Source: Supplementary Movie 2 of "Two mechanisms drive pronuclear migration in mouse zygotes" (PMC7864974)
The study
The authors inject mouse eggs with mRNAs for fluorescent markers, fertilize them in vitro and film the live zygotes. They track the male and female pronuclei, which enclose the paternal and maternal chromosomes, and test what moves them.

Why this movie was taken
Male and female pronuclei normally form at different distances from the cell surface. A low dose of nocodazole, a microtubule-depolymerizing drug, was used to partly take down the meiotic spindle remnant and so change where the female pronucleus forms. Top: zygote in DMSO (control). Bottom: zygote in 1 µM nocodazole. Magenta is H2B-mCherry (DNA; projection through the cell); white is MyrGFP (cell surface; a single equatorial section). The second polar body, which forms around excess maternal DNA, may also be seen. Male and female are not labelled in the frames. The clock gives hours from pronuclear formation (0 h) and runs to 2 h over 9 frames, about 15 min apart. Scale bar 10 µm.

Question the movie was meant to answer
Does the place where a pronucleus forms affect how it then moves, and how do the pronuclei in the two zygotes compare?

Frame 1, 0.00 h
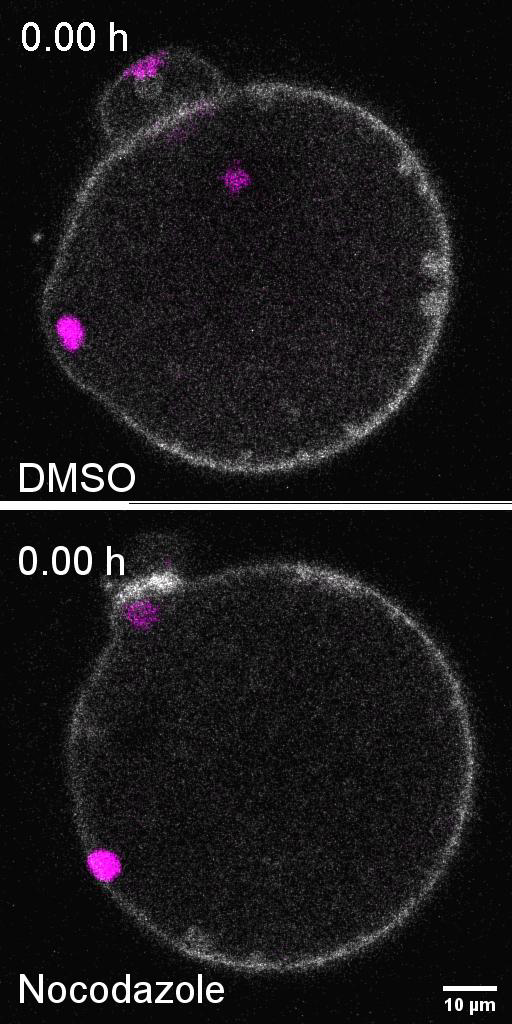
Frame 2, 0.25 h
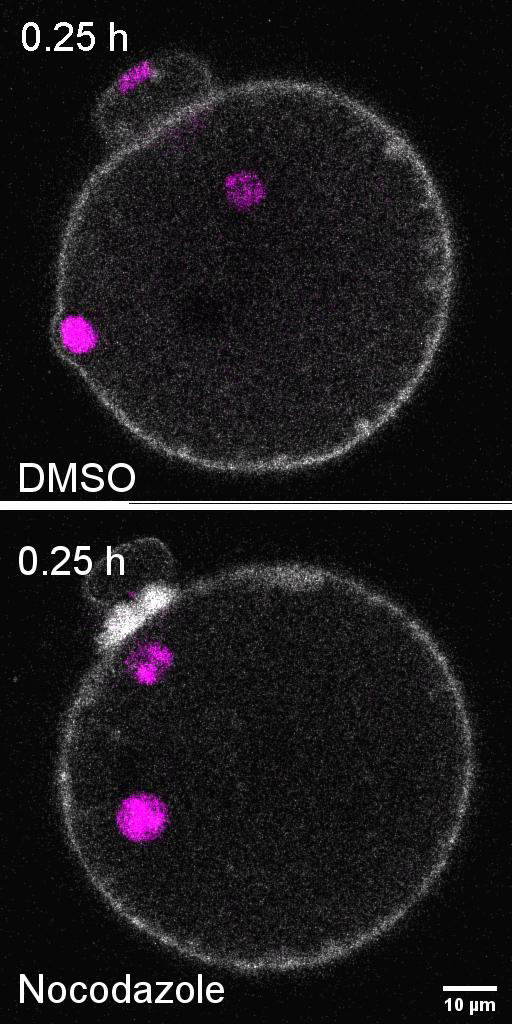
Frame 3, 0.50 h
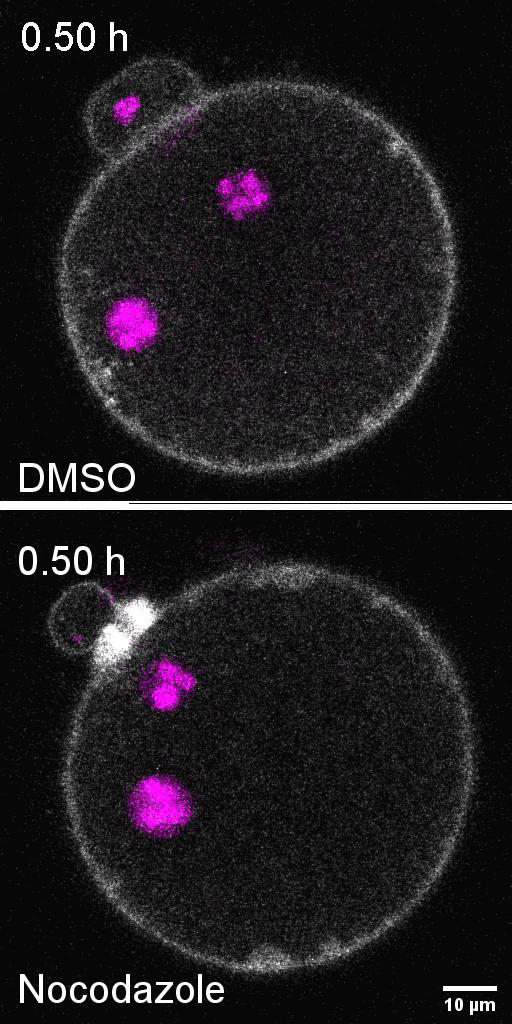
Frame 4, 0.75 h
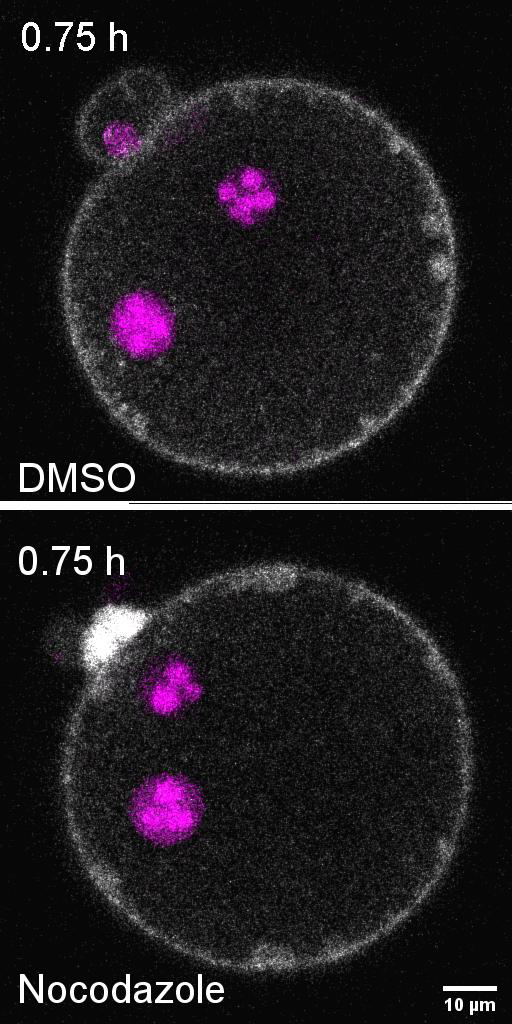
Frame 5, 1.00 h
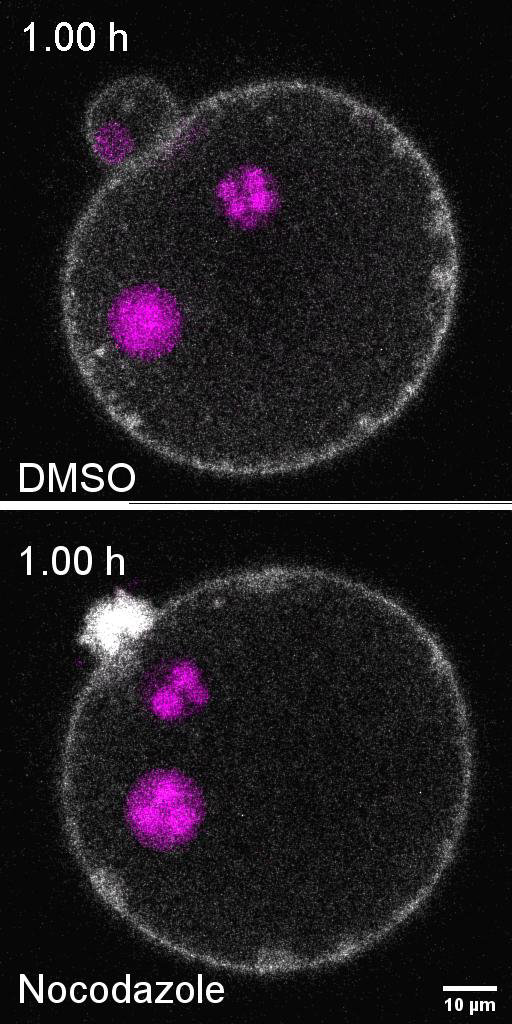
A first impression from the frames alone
A female pronucleus that starts at the cortex makes a male-like inward burst. Seen: the drug-shifted female starts about 5 µm deep and moves inward about 12–13 µm by 0.50 h, fastest in the first interval and then creeping. The deep DMSO female moves only about 3 µm. Known from other work: males leave the cortex by a fast actin-dependent step. Inference: access to the cortical machinery depends on position, not parental origin. Part of the shift is rounding of the overlying bulge, there is one zygote per condition, and the drug could act directly.

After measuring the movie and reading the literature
Female pronucleus formed near surface moves fast
When a microtubule drug lets the egg's own nucleus form right under the cell surface, it dashes inward in the first half hour much as the sperm-derived nucleus does, which is what the source paper set out to show and reports.

What is untested comes first. Every female pronucleus I saw start at the surface had been treated with nocodazole, and I found no experiment that puts her there without the drug or blocks actin in females shown to be there. Cause and mechanism therefore lean on the paper's wider evidence.

In the mouse zygote the sperm-derived pronucleus starts at the cell surface and the egg-derived one deeper, held off by the remains of the meiotic spindle. The reader noticed that when low-dose nocodazole lets the female form at the surface, she also dashes inward.

The pixels bear this out. With drift removed, she goes from 36.4 to 28.4 to 23.1 µm from the cell centre in half an hour, then nearly stops; the untreated, deeper female moves 2.9 µm. The caution about the bulge was sound: the membrane over her retreats about 7.5 of those 13.3 µm, about 2 µm is her own growth, and a gap of about 3.5 µm opens. These shares come from one zygote in two dimensions with a bright patch over the site.

It repeats. Movies 15 and 20, at 10 µM, each hold a surface female that moves 13.8 and 13.4 µm in half an hour. So 3 of 3 tracked surface females dash and 0 of 7 deeper ones do. The timing is looser than the reader wrote: two of the three move fastest in the second interval. The one deeper female with nocodazole barely moved, but she also carried a Rab11a block, so she does not separate drug from depth. In Movie 13 a thick actin cap behind the one treated female flattens and breaks into patches as she leaves.

The paper's Fig. 2 is this experiment. Its title states the finding, panel a is this pair of zygotes, and 41 control and 42 treated zygotes are plotted. The text gives 0.33 ± 0.17 µm/min and adds that three of 56 untreated males formed deep and did not dash. Not every treated female is fast: roughly 13 of 42 points lie below 0.3 µm/min. Some started deep, but the figure does not pair start with speed. Fig. 7 repeats the fast phase at the higher dose, which argues against a microtubule pull. Fig. 6 and the text place Rab11a, Spire2 and actin behind the surface female and say she 'can trigger the same launching mechanism'.

The observation holds, the interpretation is well supported, and both are the paper's own stated result. The older papers I opened, on sperm-induced cones and low-dose nocodazole, do not measure this in the passages read. The only addition is the rough split from one zygote, so this scores low.

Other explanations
1. Flattening of the bulge plus swelling, with no separate push. For: 7.5 of 13.3 µm is membrane retreat and about 2 µm growth (1 zygote). Against: a gap of about 3.5 µm still opens, and actin patches appear between cortex and pronucleus. The paper includes flattening as step one. As sole cause: 20%; my data cannot exclude it.
2. Direct drug effect rather than position. For: all 3 cortical females had nocodazole. Against: untreated cortical males burst, untreated deep males do not. The one deeper nocodazole female I tracked (27.6 µm from centre) moved only 1.6 µm, but she also carried Rab11aS25N, so this is not a clean control. Male early speed at 10 µM nocodazole is, if anything, slightly higher (Fig. 7e, p = 0.04). 8%.
3. Drift, projection or wrong identity. Against: drift corrected; Fig. 2a labels the same female. Under 2%.
4. Microtubule pull that is stronger near the surface. Against: the step persists at 10 µM nocodazole. 2%.

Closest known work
PMC7864974 (opened): the same finding, same zygotes, same conclusion and mechanism. What remains is only a rough split, for one female, between membrane retreat and true separation; the plots I saw use distance to cell centre. PMC2746308 (opened, passages): sperm chromatin induces a cortical cone, an abortive polar body that regresses by pronuclear formation, like the cap over maternal chromosomes; pronuclear speed not measured in what I read. PMC7162913 (opened, passages): low-dose nocodazole makes a protrusion around maternal chromosomes, which end in the polar body rather than moving in. PMC8404465 (not opened, search abstract only): RanGTP and actin near maternal chromosomes; a different question.

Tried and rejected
Drift as the cause: 13.3 µm remains after correction. Wrong identity: Fig. 2a agrees. Membrane-peak depth as the reference: replaced by the inner edge, because the bright patch shifts the peak. Movie 20's Rab11aS25N + nocodazole zygote as a test of the blocked machinery: rejected, since its female starts about 9 µm inside the fitted outline. 'Always fastest in the first interval': rejected, 1 of 3. Outside literature: five searches found no closer report.

